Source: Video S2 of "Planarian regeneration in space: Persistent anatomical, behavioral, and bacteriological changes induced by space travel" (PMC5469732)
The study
The authors sent planarian flatworms (Dugesia japonica, a clonal strain), either whole or cut into fragments before launch, to the International Space Station for about a month in sealed 50 mL tubes, half air and half Poland Spring water, with no handling in orbit. Matching sealed tubes stayed on Earth at 20˚C in the dark. Shape, behaviour, water chemistry and bacteria were then examined.

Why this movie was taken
It is part of the first inspection in the laboratory, about 68 h after splashdown. Space-exposed worms were moved from their sealed tube into a Petri dish of fresh Poland Spring water, gathered in the middle of the dish and filmed under bright light from above. They are probably from the tube launched with 10 whole worms, but the caption does not name the tube. A companion movie shows Earth-only controls. Single panel, ordinary colour video through a dissecting microscope; no stain or fluorescent marker. Frame interval, playback speed, duration and scale are not given; worms used were typically about 1 cm long.

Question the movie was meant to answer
What posture and movement do the worms show after transfer to fresh water, and does either change during the recording?

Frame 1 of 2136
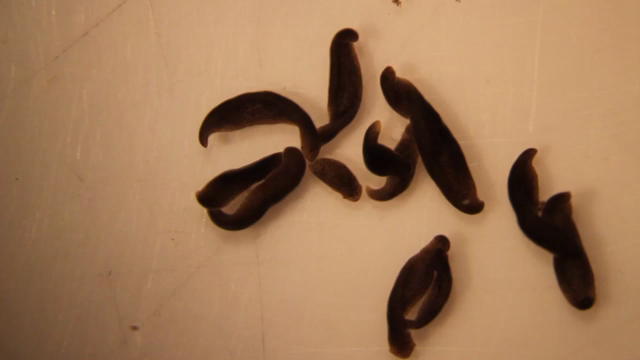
These are *Dugesia japonica*, flatworms whose natural body pigment supplies the contrast. A healthy planarian lies flat and glides on mucus, driven by the beating cilia of its ventral epidermis. Beneath that epidermis, longitudinal, circular and diagonal muscle fibres bend and shorten the body, while dorsoventral fibres keep it flat. A bilobed brain and two ventral nerve cords coordinate both systems, and the eyes normally steer the worm away from bright light. Transfer from month-old sealed water into fresh water under a lamp therefore tests whether nerve, muscle and cilia still produce a normal escape response.

At this moment the worms are not in gliding posture. Most bodies are bent into arcs or hooks, several with rolled tips. The two apparent loops, and the twisted shape at the edge of the group, are each probably two worms lying against or across one another. Curvature this strong points to uneven body-wall muscle contraction, probably with the ventral side shortened and little of the sole against the dish; in other planarians ventral body-wall muscle is the better developed side [PMC4744845]. One much shorter individual could be a fission product or a contracted worm.

A single frame cannot separate paralysis from slow writhing. Spaceflight is also not the only candidate cause: abrupt water change, handling, low oxygen in the tube or light could each provoke contraction. Uncurling and dispersal would argue for a reversible state.

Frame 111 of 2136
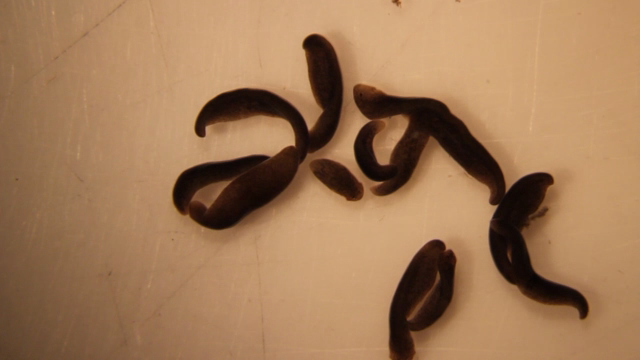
Several worms are not paralysed: their body-wall muscle is actively changing shape, although no worm has begun to glide away. The large worm beside the small coiled one first bends its upper end over, then lengthens and narrows its body, and that end finishes as a broader, paler tip, possibly the head. Narrowing with lengthening fits circular fibres squeezing the body while longitudinal fibres relax; the bend needs one side to shorten more than the other. The entangled pair at the edge of the group rearranges, and one of its worms draws a broad far end into a thin, hooked tip.

The water is still moving at first, because a loose speck drifts alongside the group, so small shifts of whole worms here may be passive; the changes of body shape are not. The lower pair also shifts its ends, but the arched worm keeps its curve and the short one hardly moves. Nerve and muscle therefore work in at least some animals, probably without the sustained flat ventral contact that ciliary gliding requires. This writhing could be righting, irritation or early recovery.

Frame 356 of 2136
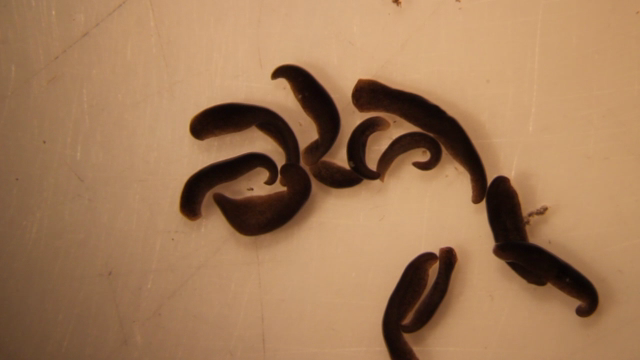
The worms can relax and lengthen, but they do not hold that state: muscle keeps pulling them back into curves, and none travels away. The broad worm at the left of the cluster shows this best. It unfolds its bent end into a wide, pale, blunt tip, stays extended for a while, then folds into a tight U. Longitudinal fibres on one face probably relaxed, then shortened again, so this curl is not a fixed deformity.

The large worm nearby straightens and turns its blunt, pale end flat, where two dark eyespots with paler surrounds become visible. That end is therefore the head, and because planarian eyes are dorsal, this worm's head now lies back uppermost. The worm emerging from beneath it curls into a hook, the arched worm unrolls its tip, and the short one narrows, probably by tilting onto its side. Each worm follows its own course, which argues against a single shared twitch.

The large worm is extended, with its head the right way up, yet stays in place. Upside-down posture cannot explain the missing gliding in this animal; contact along the trunk, ciliary drive or the command to glide may still be lacking, and these frames cannot say which.

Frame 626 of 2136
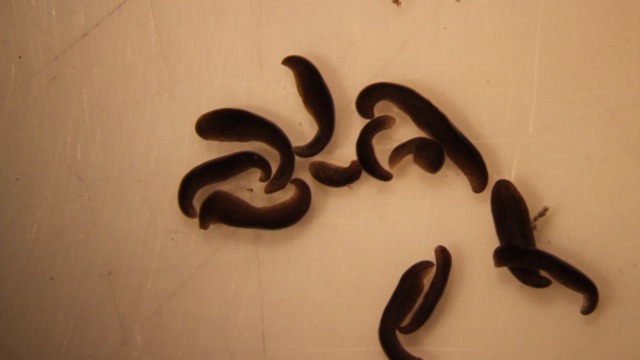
The worms' contraction is cycling and local: muscle at one end bends and relaxes while much of the trunk stays put. The hooked worm beside the large worm goes through nearly a full cycle. It unrolls its tip, extends it as a blunt, pale end, then rolls it up more tightly than before, so relaxation here is not yet lasting recovery. The large worm turns its eye-bearing head into a hook early on and largely keeps it there.

As the large worm's head hooks, it also rolls from flat towards its side: only one eye stays visible, near the outer edge of the bend. That puts the dorsal side outside and the ventral side inside the curve, so ventral longitudinal fibres have probably shortened, consistent with the stronger ventral muscle described in other planarians [PMC4744845]. Such a curl lifts or tilts the ciliated sole off the dish. The lower left worm partly opens its tight U, the short worm begins to bend at one end, and one of the overlapping pair again lays its blunt end across its partner. The C-shaped worm, by contrast, holds its curve, suggesting sustained muscle tone.

Independent timing still favours each worm's own neuromuscular control. Without dispersal, there is no sign of effective gliding.

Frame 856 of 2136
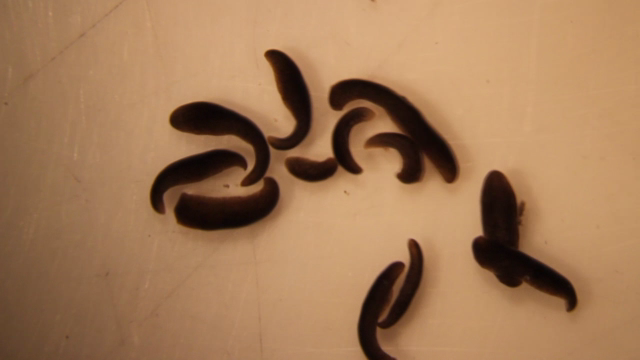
The clearest muscle event is a second relaxation in the hooked worm beside the large worm. Its tightly rolled end unwinds early in the interval, then settles as an open arc with a blunt, angular tip. The angle could be the corner of a head or an auricle, the sensory lobe at the side of the head, but no eyes are resolved on this worm. Longitudinal fibres on the inner face have probably let go at the tip while the trunk keeps enough tone to stay bent. The tight roll is therefore reversible, though earlier cycles warn against calling this recovery.

The large worm keeps its head tucked under for most of the interval, then unfolds it late on, briefly showing the eye-bearing end again before it starts to bend back. Its short and C-shaped neighbours barely change, consistent with sustained tone.

In the last few frames of the interval the whole group shifts together with nearby debris, so the dish or water moved; the worms did not glide. The plump worm at lower left abruptly loses its narrow tip as the shift begins, probably by passive rolling. No independent travel appears.

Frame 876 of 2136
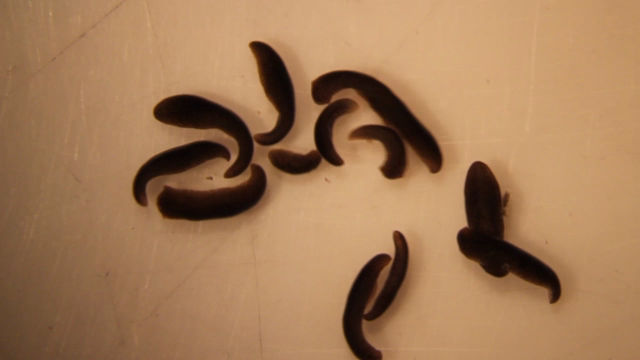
The worms keep their contracted shapes while being carried passively, so this interval adds little evidence of new behaviour. The whole group and the loose debris between the worms slide the same way by nearly the same distance, with spacing almost unchanged. Gliding driven by each worm's own ventral cilia would give separate headings and speeds.

The scratches beneath them stay put, but that probably says nothing about grip. In the companion film of ground controls, a flat, extended worm with its head leading is carried backwards together with its coiled neighbours over similarly fixed scratches. A moved dish, with the scratches lying below it, explains that best, and the same is likely here. Flowing water remains possible, but loss of mucus adhesion or ventral contact cannot be inferred from this slide.

Muscle shows only slight local activity. The plump worm's blunt end becomes more angular, with small corners, while its other end bends up a little further, though slight rolling could produce both. The hooked, C-shaped and short worms hold their curves through the displacement, consistent with sustained longitudinal muscle tone.

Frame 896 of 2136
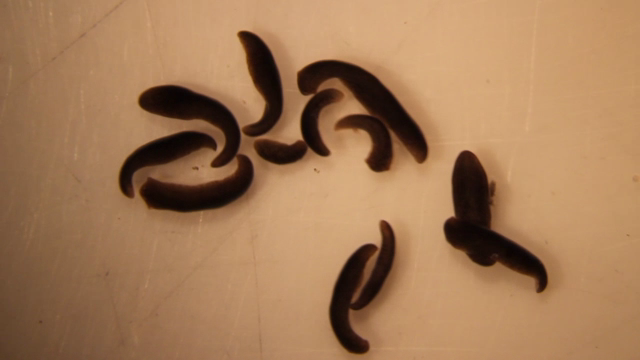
The worms are still being carried passively in their contracted postures, with almost no new muscle activity. The group and the loose debris between the animals keep sliding together, and their spacing is preserved. The movement slows, with a brief near-pause midway, and the worms do not fan out. A shared slowdown fits water or a dish coming to rest better than ciliary gliding, which each worm would start and steer separately.

The plump worm shows the clearest local change. Its blunt end becomes more oblique, drawing one corner into a point, perhaps because longitudinal fibres shorten unevenly across that margin, though a slight roll would look the same. The hooked, C-shaped, short and overlapping worms hold their curves. That is consistent with sustained body-wall tone, but the interval is too short to show that they have stopped cycling between contraction and relaxation.

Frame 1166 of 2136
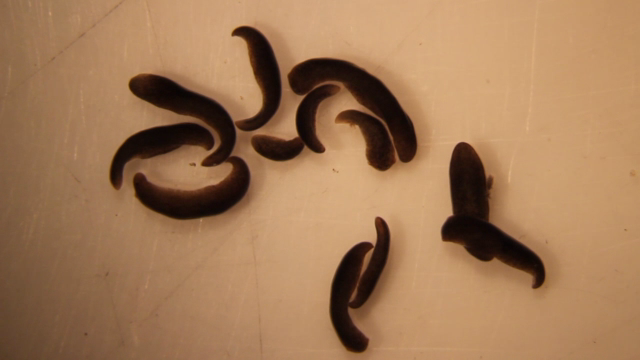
With the passive drift over early in this interval, the worms' own muscle activity is easier to read: they bend and reach but stay where they are. The large worm gives the clearest reach. Its head stays tucked while its other end broadens, then the head unfolds and the whole body straightens before it arches and tucks again. Ventral longitudinal fibres have probably let go and then shortened once more, so extension of the head is still not followed by travel.

The plump worm at lower left also changes. Its blunt, cornered end holds for a while, then rounds and draws into a narrower, upturned tip as the body deepens into a crescent. Longitudinal fibres along the inner face have probably shortened, although some rolling may contribute. The arched worm of the earlier notes quickly slims its broad end, then widens it again, while its other end reaches toward the plump worm and finally bends away. The uppermost worm's tip gradually hooks over.

The short, C-shaped and overlapping worms change little. Without the shared drift, effective ciliary gliding should show as separate tracks, and none appears. Muscle control persists in several worms, but there is still no clear recovery of locomotion.

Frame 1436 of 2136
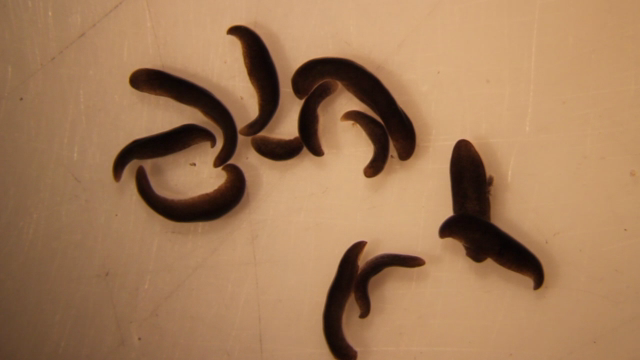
The most vigorous bend so far comes from the slender worm in the separate lower pair, so at least this animal can still recruit muscle quickly. It lies nearly straight against its partner for most of the interval, then abruptly swings its upper half outward and holds it nearly at a right angle, with the other end hooked. Longitudinal fibres on one side of the body probably shortened together. Because its lower end stays beside the partner, this is a turn in place rather than travel; contact with the partner could have triggered it, but the frames cannot show that.

Elsewhere the changes are slower. The plump worm draws one end into a narrower, raised tip and tightens its crescent. The S-shaped worm slims and opens its curve late on, while the small worm inside the large worm's arch narrows and lengthens, fitting circular contraction with longitudinal relaxation, although rolling could contribute.

The short and overlapping worms hold nearly still. No worm leaves its place, so muscle activity is still not becoming gliding.

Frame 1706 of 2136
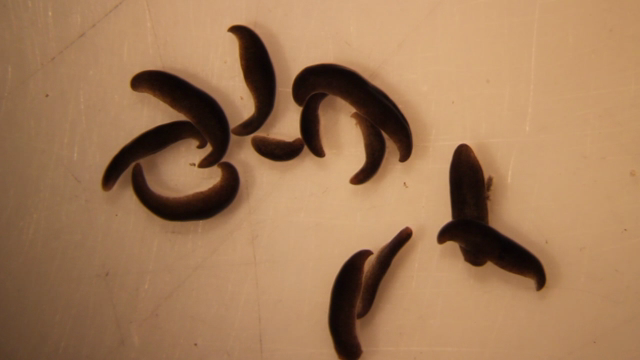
The slender worm in the lower pair lets go of its sharp bend, so that vigorous contraction was a transient act, not the start of an escape. Most of the unbending comes early, when its free half swings back toward its partner; the body then stays extended and ends almost straight. Longitudinal fibres on the bent side have probably relaxed, while its other end remains beside the partner.

The S-shaped worm again cycles through shapes. Its outer end reaches out, pulls back, then spreads into a broad, blunt end before slimming into a smooth arc, while its opposite tip stays hooked. Circular contraction could explain the slimming, although a roll from flat to edge-on would look similar. Its upper neighbour gradually thickens and shortens, fitting slow longitudinal contraction, and the small hooked worm beside the large arched one opens its lower end.

The plump worm holds its crescent, and the short and overlapping worms barely change. Extension is still not followed by gliding or dispersal.

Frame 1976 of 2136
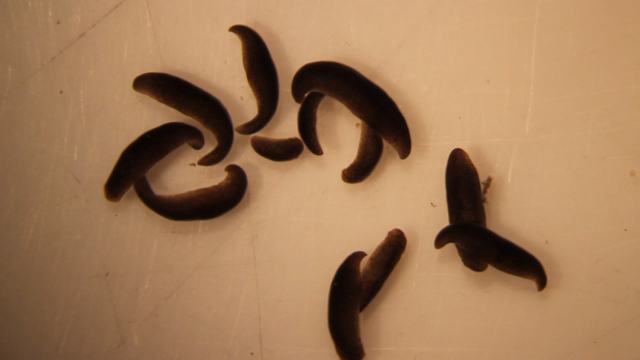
Several worms are changing from narrow to broad, which could mean that they are rolling from their edge onto a flat face, but none converts this into gliding. The S-shaped worm broadens early, its blunt outer end crossing the plump worm's thin end, then mostly holds that shape. The slender worm in the lower pair swaps its thin tip for a broad, blunt end, bends it outward midway and re-extends it, showing a paler, mottled surface. Two dark spots with pale flecks appear near that end and are probably the eyes. If so, this is the head with its dorsal side uppermost, so the animal has brought its front end the right way up and swings it as a searching worm might, yet its trunk stays beside its partner. Longitudinal shortening could also thicken these bodies.

The worm above the S-shaped one slims and straightens, then thickens and curves again, another reversible cycle. The plump worm opens its crescent slightly, then hooks its tip late on, so relaxation and contraction can occur in different parts of one body. The small worm under the large arch shortens and blunts its free end.

The short and overlapping worms barely change, and nobody disperses.

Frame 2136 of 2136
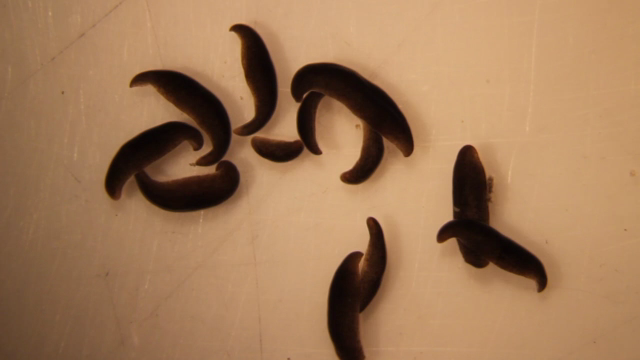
The worms end the recording still cycling between relaxation and contraction, with no recovery of gliding. The plump worm shows a whole cycle: it holds its crescent, then its trunk lengthens and nearly straightens midway while the tip stays hooked. It finally shortens and rolls that end into a rounded knob. Longitudinal fibres in the trunk probably relaxed and then shortened again, with the tip under separate control.

The slender worm in the lower pair quickly loses its broad, pale, mottled face and becomes a narrow, curved tip. This suggests that it rolled back onto its edge, so any flattening was brief, though circular contraction could also slim it. The worm above the S-shaped one draws its outer end into a hook late on, while the large, short and overlapping worms change little.

The curled posture is therefore dynamic rather than paralytic, but without dispersal under bright light, normal escape is missing. Abrupt water change is a plausible trigger; this movie alone cannot separate it from spaceflight or tube conditions.

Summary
In a healthy planarian, ventral cilia drive gliding over mucus, body-wall muscle sets shape, and the brain and nerve cords coordinate both. Here the muscle remains active, but gliding never appears. At frame 1 the worms lie curled, hooked and overlapping, and the apparent loops and twists are pairs of animals. Between frames 111 and 356 the large worm straightens and shows two eyespots on a head lying dorsal side up; soon afterwards that head hooks over again, probably ventrally. Through frame 856, individual ends unroll, extend and roll up again, each on its own schedule. From just before frame 856 until shortly after frame 896, the group is carried passively with nearby debris. Later, the large worm again unfolds and tucks its head (before frame 1166), a slender worm bends almost to a right angle (frame 1436) and straightens by frame 1706, and the plump worm nearly straightens and then rolls up its tip between frames 1976 and 2136. The short and overlapping worms change little after the drift. Longitudinal and circular fibres probably alternate in dominance, with lasting tone keeping many bodies curved, although rolling can mimic some shape changes.

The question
The movie answers clearly for the filmed period: the worms are mostly curled or bent, and they writhe in place without gliding or dispersing. Frames 1, 626, 1436 and 2136 show the posture; frames 1436 to 1706 show that strong bending reverses. Posture changes repeatedly within individuals, but the group's overall span grows only about a tenth from frame 1 to frame 2136, and locomotion does not recover. The shared displacement between frames 626 and 896 was passive. In the companion ground-control film, by contrast, some worms lengthen into flat, tapered bodies with clear heads, and at least one moves head first past its neighbours. Other control worms there stay tightly coiled or twisted to the end, so coiling alone does not mark the space-exposed animals; the lack of sustained flat extension and travel does. One film of each group, with unknown playback speeds and no pre-transfer view, cannot assign the cause to spaceflight rather than individual tube conditions or handling, nor show later recovery.

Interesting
First, about twelve bodies are distinguishable in frame 626, including one very short worm. If ten whole worms were launched in this tube, some probably divided by fission. The count is fairly secure, but the tube is not; tube records, head-tail anatomy and regeneration markers such as a blastema would test this.

Second, the large worm extends with its eyes uppermost by frame 356, and the slender worm probably does by frame 1976, yet neither glides. Being upside down therefore cannot be the whole reason for the missing locomotion. Side-view filming of ventral contact and imaging of ventral cilia would separate poor contact, failed cilia and a missing command. The slide around frames 856 to 896 does not test grip, because the dish probably moved.

Third, ends hook and release while trunks stay curved, suggesting local neuromuscular control over sustained tone. The pattern is clear, but its mechanism is a guess. An irritation response is one candidate: in other work, *D. japonica* kept in capsaicin stayed contracted with only small oscillations after its escape gait ceased [PMC6894859]. Comparing abrupt with gradual transfer in both groups would test water shock; recording muscle calcium would test the local control.

